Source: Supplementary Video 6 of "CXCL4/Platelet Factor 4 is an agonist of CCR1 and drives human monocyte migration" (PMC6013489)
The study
The authors test whether and how the chemokine CXCL4 (platelet factor 4) acts on human monocytes and the monocytic line THP-1, using migration assays, calcium measurements, receptor transfectants and receptor blockers.

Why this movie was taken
It is the no-chemokine control for the monocyte migration series; companion movies show the same kind of cells in a CCL2 or a CXCL4 gradient. Monocytes freshly isolated from healthy donors' blood were loaded into a TAXIScan device, a horizontal microchannel 5 µm deep, and aligned at one end of a terrace 260 µm long. In the companion movies chemokine is added at the other end; here the label reads "No Stimulus". Single greyscale camera view, no fluorescent marker. Cells are visible near the upper edge in the first frame. The regular rectangular outlines are not named in the paper. Kept at 37 °C, one image per minute for about 2 h; printed clock (h : min' s) at bottom right. Scale bar 100 µm.

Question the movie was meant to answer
Without any added chemokine, do monocytes move within the channel, and if so how many, how fast and in which directions?

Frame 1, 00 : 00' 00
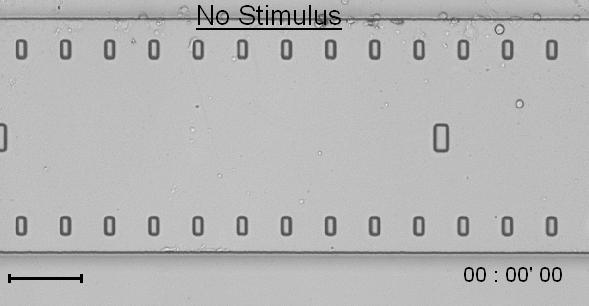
The system is human blood monocytes, confined in a channel only 5 µm deep. In suspension a monocyte is known to be wider than that, so to enter the terrace it must flatten and squeeze between floor and roof. Monocytes normally crawl by polymerising actin into a protrusion at the front while myosin contracts the rear. In a gradient such as CCL2, G-protein-coupled chemokine receptors bias where that front forms. Here no chemokine is added, so the experiment asks what the machinery does unprompted: whether cells polarise, how many leave the start line, and whether their paths share a direction. That baseline separates gradient-guided movement in the companion movies from spontaneous wandering or passive drift.

At time zero the monocytes are mostly still at the loading edge, where rounded and irregular bodies crowd along the upper border and no clear polarised front can be resolved. Two round objects, roughly 11–13 µm across and so monocyte-sized, already lie inside, one near that edge and one farther along the terrace; they were probably carried in during loading. The other specks are only a few micrometres wide, too small for monocytes, perhaps platelets or debris. The open terrace is otherwise nearly empty, and the regular outlines are probably pillars supporting the roof. One frame cannot show motility.

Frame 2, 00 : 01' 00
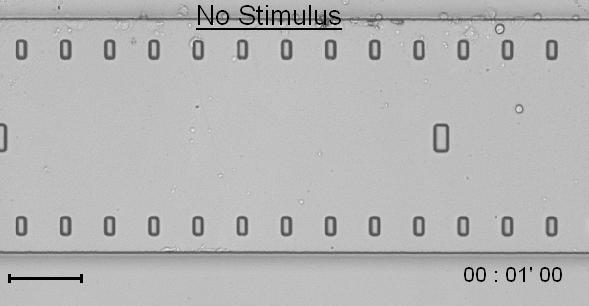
One monocyte-sized cell shifts deeper into the terrace, but it does not look as though it is crawling. The isolated round cell moves about 7 µm farther from the loading edge in this minute, with almost no sideways displacement, and its outline stays circular, with no visible leading protrusion or trailing tail. That speed is within the range known for crawling leukocytes, so speed alone does not settle the cause. A cell driving itself by actin would be expected to elongate, so this one is more probably weakly attached and carried by slow residual flow. Most of the small specks stay put, but if they are stuck to the glass they would not report such a flow.

The other round cell, near the edge, hardly moves, and the crowded cells show no clear advance or polarised front. One minute without chemokine therefore gives no convincing sign of active migration; a steady straight path with no shape change would strengthen the case for drift.

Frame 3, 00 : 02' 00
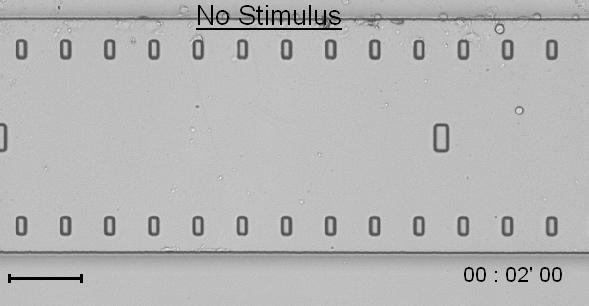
The isolated monocyte-sized cell is slowing down, which fits passive drift that is dying away better than the start of crawling. It creeps only about 2 µm farther from the loading edge, compared with roughly 7 µm in the minute before. It keeps the same heading and a circular outline, with no visible protrusion or trailing tail. A speck far too small to be a monocyte now creeps about 3–4 µm the same way, which also points to a weak flow. Probably this is flow left over from loading, subsiding as the pressures at the two ends of the terrace equalise. Firmer integrin-mediated adhesion or friction against floor and roof could also brake the cell.

The round cell near the edge stays in place, and no crowded monocyte clearly advances. Two flattened ones are nonetheless reshaping without added chemokine. One, stretched as a crescent along the side of a first-row pillar, is gathering itself at the pillar end facing the loading edge; another beside a neighbouring pillar has turned angular. Both probably extend and withdraw actin-rich lamellae, though this is not yet migration.

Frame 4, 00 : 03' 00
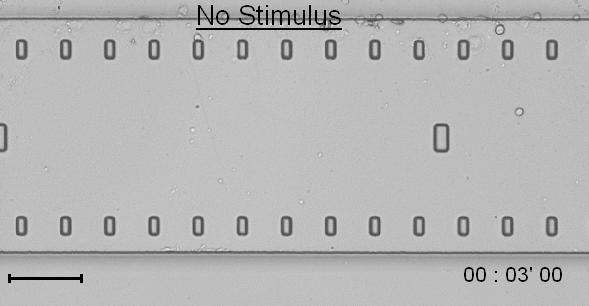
A flattened monocyte is now crawling into the terrace without added chemokine. Just inside the loading edge, the cell that had turned angular beside a first-row pillar has slid along the pillar's side, its centre advancing roughly 10–12 µm in this minute while its body spread into a broad, faint disc. A cell carried by flow should not reshape like this, so it is probably pushing an actin-rich lamella along the pillar wall. It has not yet passed the row. The crescent-shaped cell at another pillar has meanwhile finished contracting into a compact body at the pillar end facing the edge, so flattened cells are protruding and retracting from the start.

The isolated round cell behaves differently. It moves only about 1–2 µm this minute, after roughly 7 and then 2 µm, on the same heading and still circular. A step this small is close to what can be measured, so the trend matters more than the number, and it continues the decay expected of leftover flow. The round cell near the edge stays essentially in place.

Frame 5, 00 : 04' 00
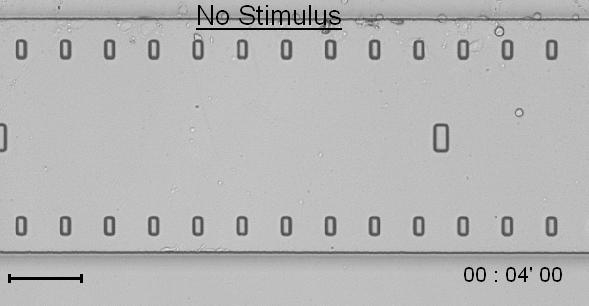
The two round monocyte-sized cells now behave differently, so a single fading flow no longer explains both equally well. The isolated one has practically stopped, with about 1 µm of movement at most, near the limit of measurement. The one beside the loading edge, nearly stationary until now, shifts roughly 2–3 µm deeper into the terrace. It stays circular with no resolvable front, so it may have loosened its hold or been nudged by neighbours or local flow. An early, unresolved contraction or protrusion of its own is also possible, and one small step cannot decide.

Among the flattened cells just inside the edge, the faint outlines near the first pillars look rearranged, including the one noted last minute. They are probably spreading or probing with thin actin-rich lamellae, which would be spontaneous activity without added chemokine. Their low contrast prevents following individual margins securely, and the far part of the terrace shows no new monocyte, so sustained migration remains unproven.

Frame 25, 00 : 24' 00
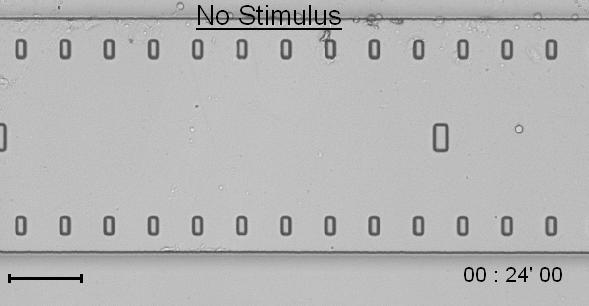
Monocytes now move in two different ways, one carried and others crawling. The round cell from beside the loading edge squeezed between the first pillars by 00:13, then crossed the terrace at about 60–80 µm per minute, with a one-minute pause level with the isolated round cell, and left at the far end by 00:19. It stayed round with no front or tail and outran every crawler here, so flow probably swept it. The isolated cell, only about 40 µm from its path, moved just 22 µm in twenty minutes, so adhesion or wedging between floor and roof probably holds it.

Crawling cells change shape as they go. At the lateral margin a broad, faint monocyte passed the first pillar row near 00:20 and advances roughly 9 µm per minute. Another, since 00:17, has crept down one side of a first-row pillar, round its inner end and back up the other. The flattened cell first seen sliding along its pillar has likewise wrapped the inner end. Without a gradient, walls may be guiding these fronts, so motile cells stay at the row.

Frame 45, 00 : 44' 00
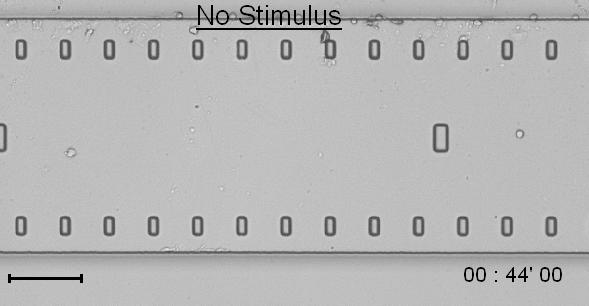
One monocyte has crawled from the lateral margin to mid-terrace without added chemokine, so spontaneous motility can carry a cell deep into the channel, though not steadily. For about twelve minutes it ran obliquely deeper at roughly 9 µm per minute, at first stretched across its path as a broad front would be. It then shortened and slowed to about 3 µm per minute. Over the last four minutes it moved only about 5 µm, mostly sideways, while its outline turned ragged and then rounder again. Probably actin protrusions now form and collapse without one front becoming stable, as expected when no gradient favours a direction.

Other cells are motile yet go nowhere. The monocyte circling a first-row pillar completed its first lap near 00:30 and, still turning the same way, has most of a second behind it. It probably keeps a lasting front pressed to the pillar wall, so wall contact may trap motile cells near the start. A granular cell at another pillar reshapes without advancing, and one nearer the edge has lately backed several micrometres. The isolated round cell gained only about 6 µm in twenty minutes and stayed circular, favouring weak, fading drift.

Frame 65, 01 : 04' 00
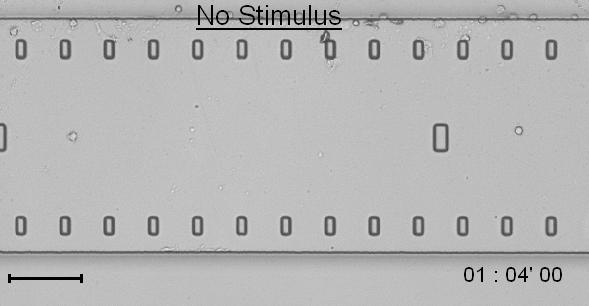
The monocyte in mid-terrace has turned back, as an unguided crawler might, but not in one run. It backed about 15 µm toward the loading edge by 00:50, went about 6 µm deeper again by 00:56, then backed once more, ending about 22 µm nearer the edge. Its ragged outline kept changing, so competing actin protrusions probably gave weakly directed steps with no lasting front.

The isolated round cell also shifted about 4–5 µm toward the edge, so weak flow may have reversed. It did not share the crawler's back-and-forth path, so flow cannot explain most of that.

At the first pillars, the circling monocyte finished its second lap near 00:51 and has nearly closed a third, taking roughly 15–20 minutes for each and turning the same way throughout. It is persistently motile but held to the pillar, perhaps because the wall adds surface for adhesion or steers its front. In Dictyostelium, confinement between side walls is known to stabilise polarity (PMC4262208). At the next pillar an elongated monocyte recently became compact, probably by retracting its lamella. None has newly entered the open terrace, so low net migration here need not mean low motility.

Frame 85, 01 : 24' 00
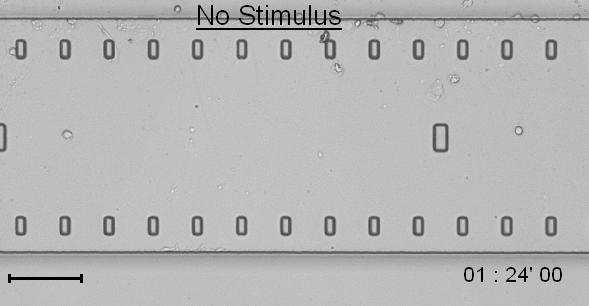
Two more monocytes have now crossed the first pillar row and entered the open terrace, so the unstimulated population is not as edge-bound as it seemed at 01 : 04. One is the cell that had circled its pillar: coming down the side a last time, it let go of the inner end at about 01:08 and spread into the open. The other slid down its own neighbouring pillar and let go about eight minutes later. Leaving the wall, rather than starting to move, was thus the delayed step for the first. Each made a net 3 µm per minute over the interval. In the last four minutes they went roughly 9–12 µm deeper, alternating between broad, faint and compact forms, as expected when actin-rich lamellae extend and myosin then contracts the body. They now lie only about 25 µm apart.

Shared flow is an unlikely cause: the isolated round cell stayed in place, and the mid-terrace crawler shifted only about 8 µm, mostly sideways. Crowding at the edge, or factors released by the cells, might favour inward movement.

Other attempts fail. One long, thin monocyte poked past the pillars, then withdrew most of that extension, while a flattened cell beside another pillar became compact and advanced only slightly.

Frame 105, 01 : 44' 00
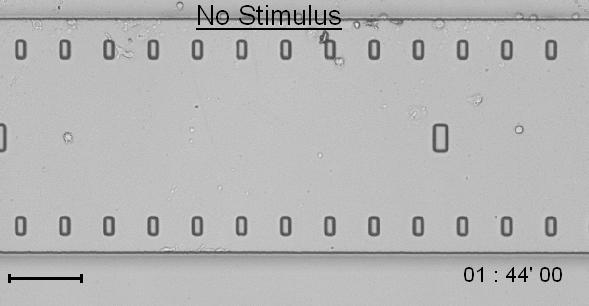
The two monocytes that entered the open terrace met and then parted, which fits spontaneous crawling without a shared guide. At about 01:25–01:28 their margins touched or nearly did, with centres some 20 µm apart. They then separated steadily to about 80 µm, each ending about 40 µm from where it was twenty minutes ago. This may be contact repulsion, as known for Drosophila haemocytes (PMC4398973), but one meeting cannot separate that from chance. The more spread cell even backed about 12 µm toward the edge before advancing about 4 µm per minute in the last four minutes, while its more compact companion mostly edged sideways. Each kept switching between spread and compact forms, probably making and losing its own actin-rich front.

A third monocyte slid past the outermost first-row pillar at about 01:27 and left the field at the lateral margin about ten minutes later.

Others gained little: a compact monocyte beside a pillar backed about 8 µm toward the loading edge and rounded up, and a long, branched one at another pillar extended and retracted with its rear still caught near the pillar. The mid-terrace crawler gained only about 4 µm, and the isolated round cell stayed in place, so bulk flow cannot easily explain the pair.

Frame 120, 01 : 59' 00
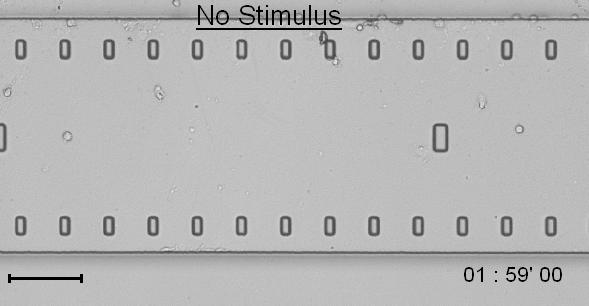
Unstimulated monocytes keep switching between advancing and stalling. The branched cell beside a first-row pillar has freed itself and crawled about 70 µm deeper and to the side, some 30 µm of it in the last four minutes. At first it was plainly polarised, with a broad, changing front and a long, thin tail pointing back to the pillar; as the tail came free and shortened, the cell sped up. One actin-rich front probably won, and myosin then drew in the rear. Another monocyte came in from the lateral margin at about 01:50, probably the one that had left there, and has crept some 15 µm deeper.

The more spread of the diverging pair went about 50 µm deeper, then slowed beside a mid-terrace pillar while repeatedly spreading and contracting. Its companion shifted less than 10 µm. The mid-terrace crawler hardly moved and turned from ragged to smooth and round, probably withdrawing its protrusions. The isolated round cell stayed put, again arguing against bulk flow now.

Over two hours without chemokine, then, a few monocytes migrate intermittently. Their inward bias may just reflect starting at an edge, and no crawling cell I followed reached the far pillar row; only the early round drifter did.

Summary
Monocytes squeezed into a 5 µm gap probably move by actin protrusion at a front and myosin contraction behind it. Without added chemokine, nothing sets where that front forms. Flattened cells were already reshaping and sliding along the first pillars within minutes (00:03). Two round cells moved passively: one was swept across the whole terrace and out by 00:19, the other slid about 40 µm deeper by 00:40, slipped back slightly and stopped. Near 00:20 a monocyte crawled past the first pillars at the lateral margin; it reached mid-terrace by 00:36, wandered back (00:44–01:04) and had rounded up by 01:59. Another circled one first-row pillar three times between 00:17 and 01:05, then let go into the open. A neighbour followed. The two met, then parted to about 80 µm by 01:44. A third crossed near 01:27 at the margin, and a long-tailed cell pulled free and ran inward after 01:50. Most monocytes stayed near the edge, spreading and retracting.

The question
Yes, some unstimulated monocytes move. About five lay in the open terrace at 01:59, apart from the isolated round cell and one just past a pillar, against one crawler at 00:24. Speed was uneven: bursts of roughly 7–12 µm per minute, net rates nearer 1–3 and long stalls. Net movement was mostly inward, with sideways steps, reversals and circling. Starting at an edge can produce that bias without guidance, and early flow added passive inward transport. No crawling cell reached the far pillars. In the companion movies about 17 cells (CXCL4) and 19 (CCL2) were past the first row at the same time, so the control is clearly lower, though starting numbers were not matched and this is one movie each. Counts and speeds are approximate because contrast is low.

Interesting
First, low net migration was not low motility: one cell circled a pillar the same way for almost fifty minutes before crossing. The wall may add adhesive surface or steer the front. I am confident of the circling, less of the cause, with one full example. Compare channels without pillars, block integrins, and image actin along the wall.

Second, moving monocytes alternated between faint, spread shapes and compact ones, and one trailed a long tail that had to come free before it sped up. This could reflect lamella extension, competing fronts and rear contraction. I am sure of the shapes, not the mechanism. Image labelled actin and myosin, and inhibit Arp2/3, ROCK or myosin II.

Third, a round cell crossed at 60–80 µm per minute while another, about 40 µm away, barely moved. Flow probably carried one and adhesion or wedging held the other, so round cells should be scored apart from crawlers. They may be poorly adherent, damaged or a different cell type; this is a guess. Add tracer beads to report flow, and use viability dye and CD14/CD16 staining.

